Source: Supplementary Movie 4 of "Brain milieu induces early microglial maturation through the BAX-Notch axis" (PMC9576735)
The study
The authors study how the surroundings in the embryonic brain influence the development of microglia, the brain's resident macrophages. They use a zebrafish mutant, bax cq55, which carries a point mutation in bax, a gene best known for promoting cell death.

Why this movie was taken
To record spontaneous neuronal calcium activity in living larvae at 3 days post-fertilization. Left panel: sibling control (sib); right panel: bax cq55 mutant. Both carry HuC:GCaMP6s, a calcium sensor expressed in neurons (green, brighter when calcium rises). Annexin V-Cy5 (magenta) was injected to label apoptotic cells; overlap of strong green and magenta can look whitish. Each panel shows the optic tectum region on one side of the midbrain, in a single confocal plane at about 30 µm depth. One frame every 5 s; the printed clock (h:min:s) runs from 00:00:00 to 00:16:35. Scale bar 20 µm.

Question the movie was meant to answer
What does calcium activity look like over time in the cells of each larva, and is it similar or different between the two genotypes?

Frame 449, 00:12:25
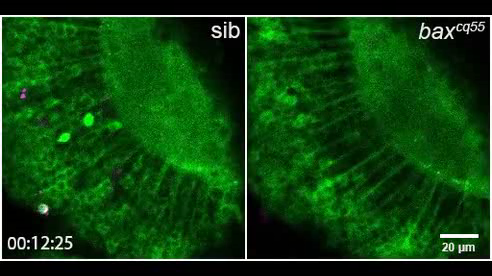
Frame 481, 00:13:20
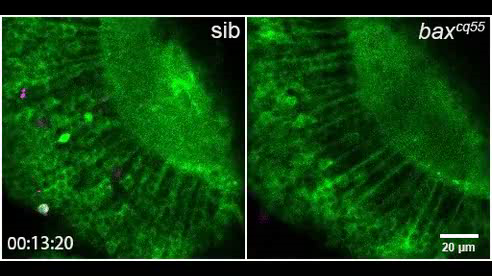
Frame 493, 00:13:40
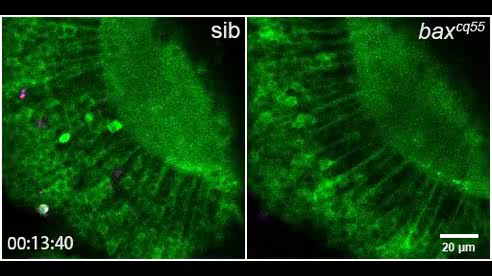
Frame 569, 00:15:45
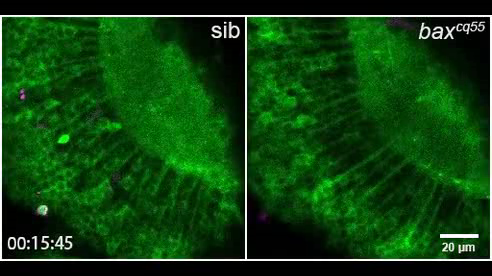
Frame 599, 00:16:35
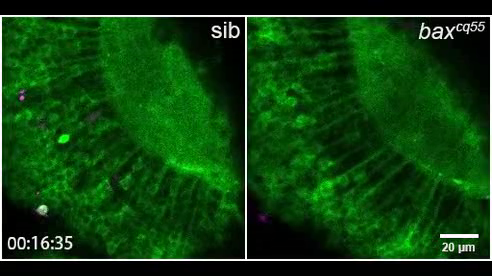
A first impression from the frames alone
One neuron goes through strong calcium rise, rounding and disappearance while faint Annexin V-labelled material moves to its position. Seen: a weak profile brightens over about 20 s around 11:45. It fills the whole soma instead of forming a ring, rounds from about 7 to 5 µm by 12:50, dims from 13:20 and is lost by 14:30. A faint Annexin V streak lies about 15 µm away toward the neuropil, in a sensor-free gap, while the soma is bright. It ends within a few micrometres of the vanished soma's position. Known: sustained calcium overload can accompany neuronal death, and phagocytes can carry older Annexin V-positive cargo. Inference: this may be calcium overload and death, with an already loaded phagocyte arriving. The order (calcium first, no label on the cell itself, cargo arriving from outside) is the unusual part. The alternatives are that the soma left the plane or that the cell simply recovered.

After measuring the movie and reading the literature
Neuron flares, narrows, fades; death label appears there
In one living fish larva a single nerve cell lit up with calcium for about four and a half minutes, narrowed and faded without carrying the death label, and faint death-labelled material then occupied its spot; whether the cell died or was eaten was not tested.

The tests that would settle this cannot be run on the file: it has one plane and no stable neuronal marker, caspase sensor or microglial marker. What follows is one cell in one larva.

Developing tectal neurons signal with calcium, and many die. The paper separates the two with injected Annexin V: labelled cells are apoptotic, unlabelled ones are active. One sibling neuron fits neither class well. From about 10:00 a flat, ring-like profile brightens in steps, and at 11:45-12:00 it becomes a filled, round body at display saturation. It stays elevated for 275 s; its active neighbour never exceeds 70 s in eleven runs. At three matched brightness levels it is narrower on the way down than on the way up, for example 4.3 against 5.5 µm, and the neighbour is never below 5.1 µm. It fades to background by about 15:00 and never carries Annexin: 8 in its core, against 190 in the labelled cell of the same larva.

Faint label appears 7-8 µm away at about 12:30. Its leading edge reaches the soma's former centre by 15:30 and passes it by 16:30; tissue drift is under 1 µm. But the label's peak stays 7 µm away until 14:30, when the soma is almost gone, and the object brightens as it advances, so some of the movement may be growth in the plane.

Early death is my leading reading, at about even odds. Several measurements speak against a wider claim. Fading began before contact. Of two label-free filled cells with long elevations in this panel, only one vanished; the other stayed bright for over 11 minutes. Of two label objects that newly appeared in the cell layer, only one coincided with a lost neuron. A similar flare in one soma of Movie 6 did not narrow at matched brightness. Departure from the plane and recovery remain open; steady focus and neighbours exclude general drift, not one cell moving.

The paper already reports sustained calcium in Annexin-positive neurons and shows one filling and rounding (Fig. 5a,b). That is the nearest result; there the label is present from the first panel and the cell persists. Glia engaging dying cells before an Annexin reporter appears are known in fish retina, and serial clearance of apoptotic neurons by tectal microglia is established. My searches found no paper joining all the parts, but they were few.

What is left is a single suggestive case: perhaps some label-free bright neurons are dying. Fast z-stacks with neuronal, microglial and caspase reporters would decide it.

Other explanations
The first two are alternatives to death.

1. The soma left the plane (about 28%). For: a section nearer the pole is smaller and dimmer; its centre moved in plane. Against: neighbours keep position and sharpness, which excludes general drift but not one cell moving.

2. Long calcium event followed by recovery (about 24%). For: green only returns to about baseline; the rise is stepped; neurons at baseline are nearly invisible here. Against: 275 s against 70 s at most in one active neighbour, which never narrows like this. Only one neighbour was used as control.

The next concern the label, whatever happened to the neuron.

3. Coincidence (about 50%). For: another label object near (116,173) comes and goes (6-8 and 11-15 min) with green at 44-56 and no bright neuron lost there; the peak moves only after fading. Against: place and timing fit.

4. The dying cell itself turning Annexin-positive (about 10%). Against: the signal starts 7 µm away.

5. Growth or entry into the plane rather than travel (about 35% for much of the advance). For: the object brightens from about 9 to 31 while its thresholded edge advances. Against: peak and centroid also shift.

6. Compression or colour artefact (under 3%). Leakage at green edges is real and affects the faint signal before about 14:00; the late object has no green edge.

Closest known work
Nearest: PMC9576735 (source; opened): sustained calcium with filling and rounding in Annexin-positive neurons of the same preparation. Different: label is there first and the cell stays.

PMC10820749 (opened, passages): larval zebrafish retina; Müller glia often extend around a dying cell before the AnnexinA5 reporter appears, then hand cargo to microglia. Different: retina, marked glia, no calcium in the passages read.

PMC9674339 (opened, passages): tectal microglia engulf one apoptotic neuron at a time. Different: targets already labelled; the searched passages show no calcium imaging.

PMC4553390 (opened, passages): laser-ablated spinal neurons shrink and gain Annexin V within minutes. Different: injury, label on the cell itself.

PMC6685703, PMC4336556, PMC3481398 (search abstracts only): high-calcium tumour cells interacting with microglia through ATP; microglia eating viable neurons in inflammation.

Left as new: one unlabelled tectal neuron whose flare and narrowing came before label appeared at its site. No mechanism is left as new.

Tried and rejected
Fixed-threshold area was rejected as evidence of shrinkage because it follows brightness; half-maximum width at matched brightness was used instead. Raw red/blue was rejected because bright green edges leak colour; it was regressed out. My first reading of the Movie 6 soma as shrinking (37 to 28 px2) was dropped: it compared a saturated with an unsaturated profile. The leading edge alone overstates label travel, because it moves with brightening; the peak is now reported too. Focus and tissue drift were tested and are too small. The Movie 5 search was uninformative. Patch correlation is suggestive only.

